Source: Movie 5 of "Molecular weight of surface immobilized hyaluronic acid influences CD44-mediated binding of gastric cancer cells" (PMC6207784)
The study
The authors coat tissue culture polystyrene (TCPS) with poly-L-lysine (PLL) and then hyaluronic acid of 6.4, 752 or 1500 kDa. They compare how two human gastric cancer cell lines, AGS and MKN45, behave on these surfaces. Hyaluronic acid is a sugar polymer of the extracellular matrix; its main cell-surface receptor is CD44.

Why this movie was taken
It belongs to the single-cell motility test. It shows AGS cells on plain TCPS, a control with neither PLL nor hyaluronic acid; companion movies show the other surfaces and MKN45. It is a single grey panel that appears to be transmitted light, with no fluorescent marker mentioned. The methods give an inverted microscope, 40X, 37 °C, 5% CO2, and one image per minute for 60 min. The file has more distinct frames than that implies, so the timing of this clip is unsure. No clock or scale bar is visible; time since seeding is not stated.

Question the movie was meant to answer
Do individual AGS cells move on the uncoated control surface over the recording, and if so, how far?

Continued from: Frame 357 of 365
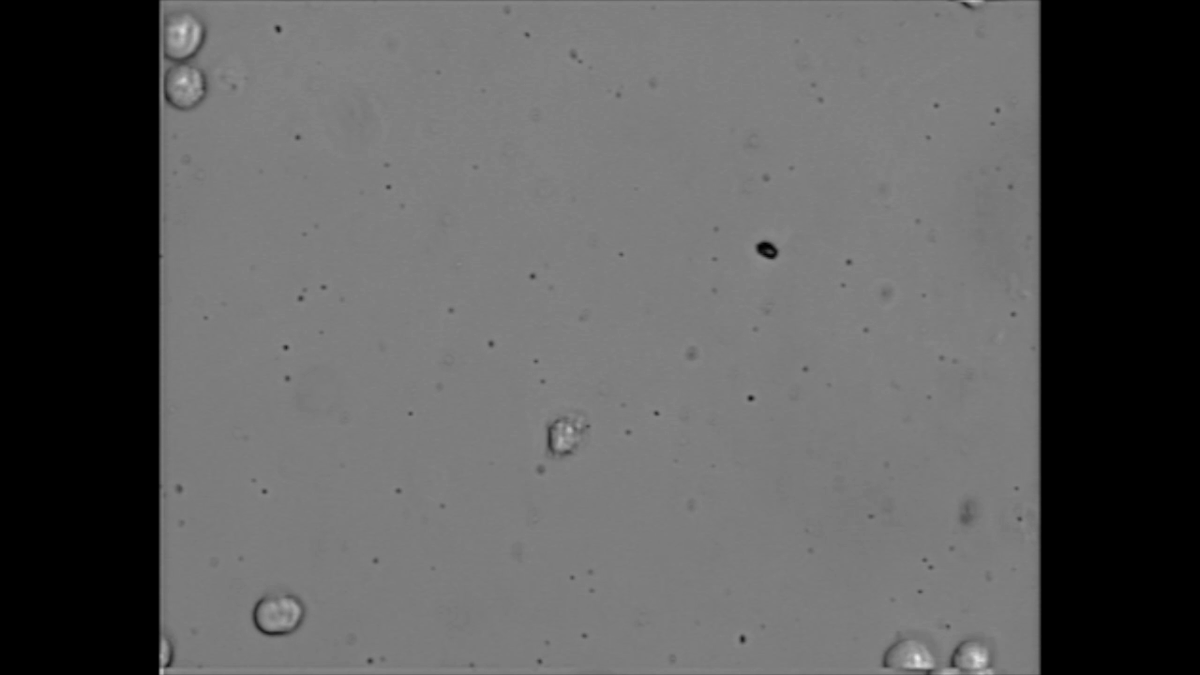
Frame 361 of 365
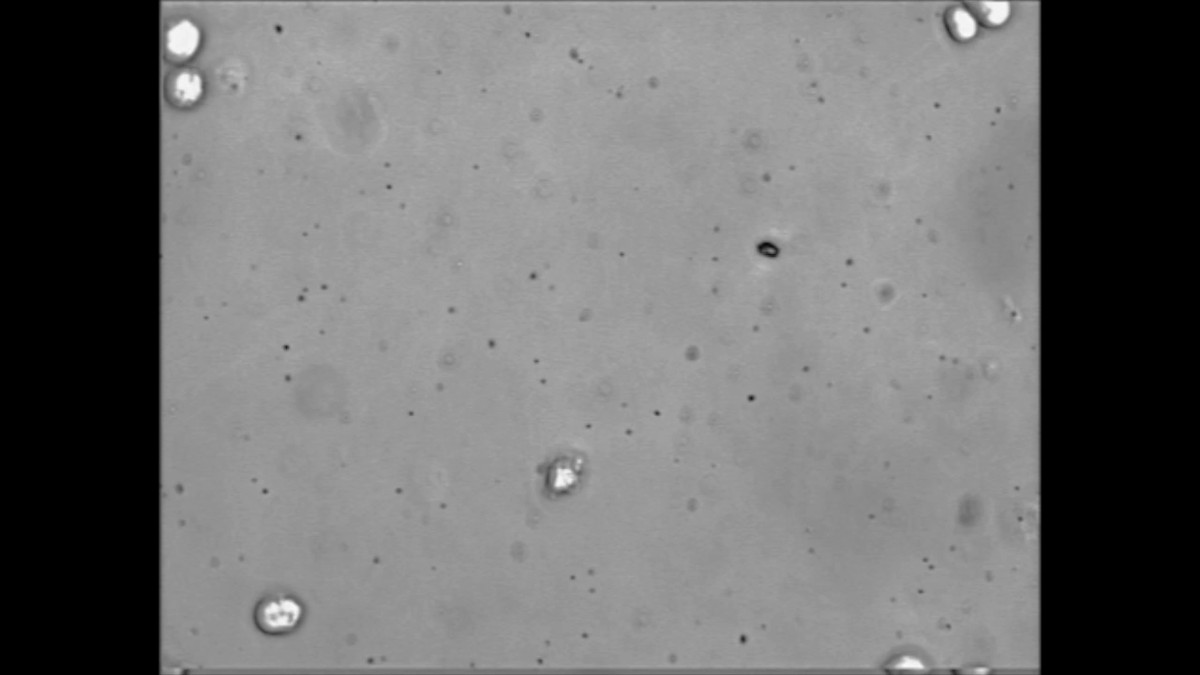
Flow keeps sorting the AGS cells by grip. Unattached cells move down the field together in what is probably one step of about a minute. The lobed mid-field cell travels nearly one diameter, the large cell about a third, and the former right-hand resident slides almost entirely out of view. That resident's loss of hold now looks lasting.

The edge at the upper border proves to be an arriving cell: two smooth cells, touching or nearly so, now sit there, one slightly oval and the other cut by the border, so suspended cells are still being delivered. Whether they adhere to each other is unknown. The cell at the left border has slipped to the lower corner, passing out of the field.

The lower-left resident holds its place and oval shape, and the upper-left cells shift by less than a tenth of a diameter. The brighter cell interiors accompany a brighter background, so they indicate an exposure or focus change, not cell death or division. No lamella appears, so the large displacements remain passive, not crawling.

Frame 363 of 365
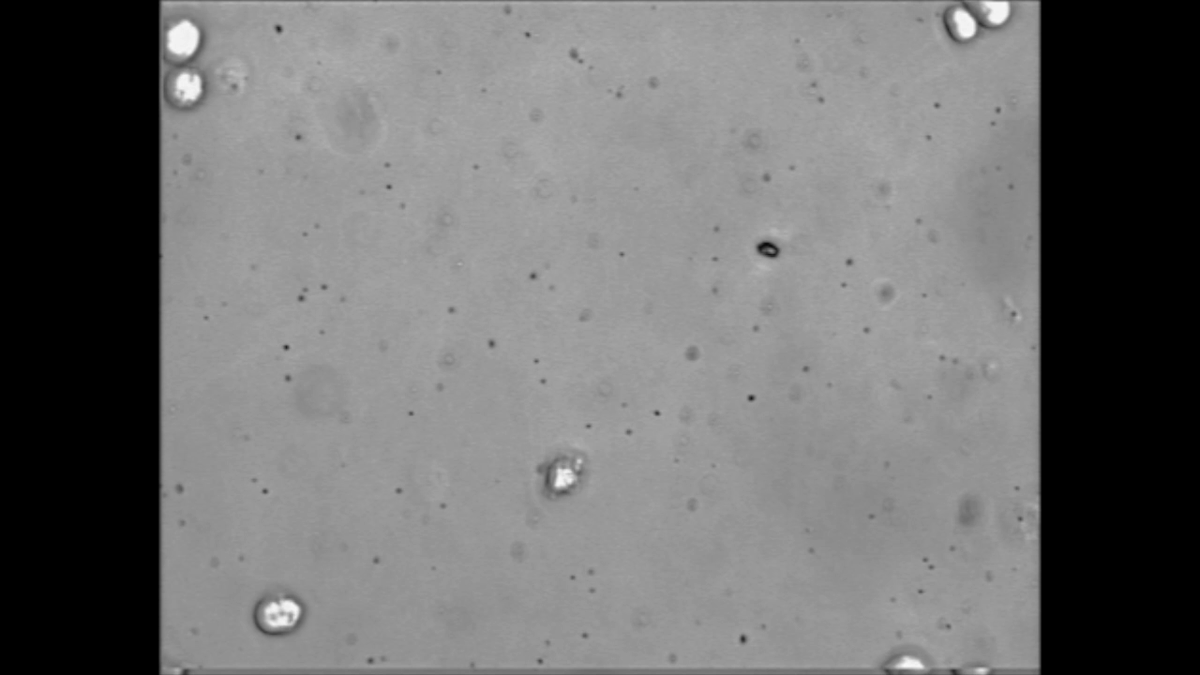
The AGS cells show no visible change. The lobed mid-field cell, which moved nearly a diameter in the last step, now keeps both its position and its outline. The lower-left resident, the upper-left cells and the new arrivals at the upper border also stay exactly where they were.

This stillness does not mean that the flow has stopped or that the drifting cells have gained a grip. If each image is held for six frames, frames 361 to 363 all repeat one image, so probably no real time has passed for the cells. By that count this is also the last of 61 images, in which case the recording ends with suspended cells still being carried and no lamella or crawling seen.

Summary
Adherent cells usually crawl once integrin bonds mature into traction-bearing adhesions. Here the balance between weak attachment and moving medium dominates instead. Times assume that each image is held for six frames, about one minute.

Most suspended cells are swept through in bursts, starting with the jump by frame 7 (1 min). By frame 55 (9 min) some resist. The lower-left cell keeps hold to the end, turning slightly oval between frames 205 and 253, while a right-hand cell rocks as if loosely tethered. A drifting cell meets this neighbour at frame 129 (21 min) but has left by frame 133.

A joined pair enters around then and crosses the field intact. It lodges against the right-hand cell by frame 253 (42 min) and pivots before frame 301, and the group gives way by frame 349 (58 min). New cells keep arriving until the end. Cells hold, bleb, roll and detach, but none visibly extends a lamella, so attachment never progresses to crawling. A faint flat body that arrives by frame 13 and stays put is of unknown identity.

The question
The movie answers this partly. Many AGS cells change position, some by more than ten diameters (frames 55 to 99), but shared direction and speed indicate passive transport. The drift also changes heading during the hour, from oblique early on to nearly straight toward the lower border late, and around frames 235 to 241 free cells, the pair and a dark particle veer together. The best-attached cell, at the lower left, shifts only about an eighth of its diameter relative to the background specks between frames 117 and 363, about 41 minutes if the timing is right. That could be rocking or slight drift.

I therefore find no clear crawling, and cannot exclude very small active movements. Distances in micrometres are unavailable without a scale bar. Tracking cell centres alone would count drift as motility. In the companion movie on PLL, arriving AGS cells largely stay and crowd the field, whereas few stay here, so that comparison partly reflects capture, though cell supply may also differ. One field with unknown seeding time cannot represent AGS cells on TCPS generally.

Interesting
1. Cells differ in grip: the lower-left cell stays while others detach. It may have had longer contact or more active integrins; local flow or nonspecific sticking could also contribute, since a dark particle also arrested. I am confident of the difference, not its cause. Controlled-flow detachment, with integrin-blocking antibodies and inert beads, would test this.

2. The joined pair stays together for over half an hour, whereas the single cells that met at frame 129 separated. AGS cells have little or no E-cadherin and showed no calcium-dependent aggregation (PMC2362351), so the pair may share an intercellular bridge from division or use other adhesion molecules. The persistence is clear; the mechanism is unknown. Midbody staining, tracking from division and calcium removal would help distinguish them.

3. Cells bleb without spreading, and one appeared to lose its blebs during a pause (frames 103 to 117). Rounded blebbing normally precedes lamella formation, which fibroblast-like Vero cells begin about seven minutes after attaching to glass (PMC6310885); the lower-left cell holds for about 50 minutes without one. This could be a prolonged pre-spreading state in poorly attached cells, or stress. I am moderately sure of bleb retraction, since rotation could mimic it. Faster imaging of membrane and actin, a viability dye and myosin inhibition would test this.

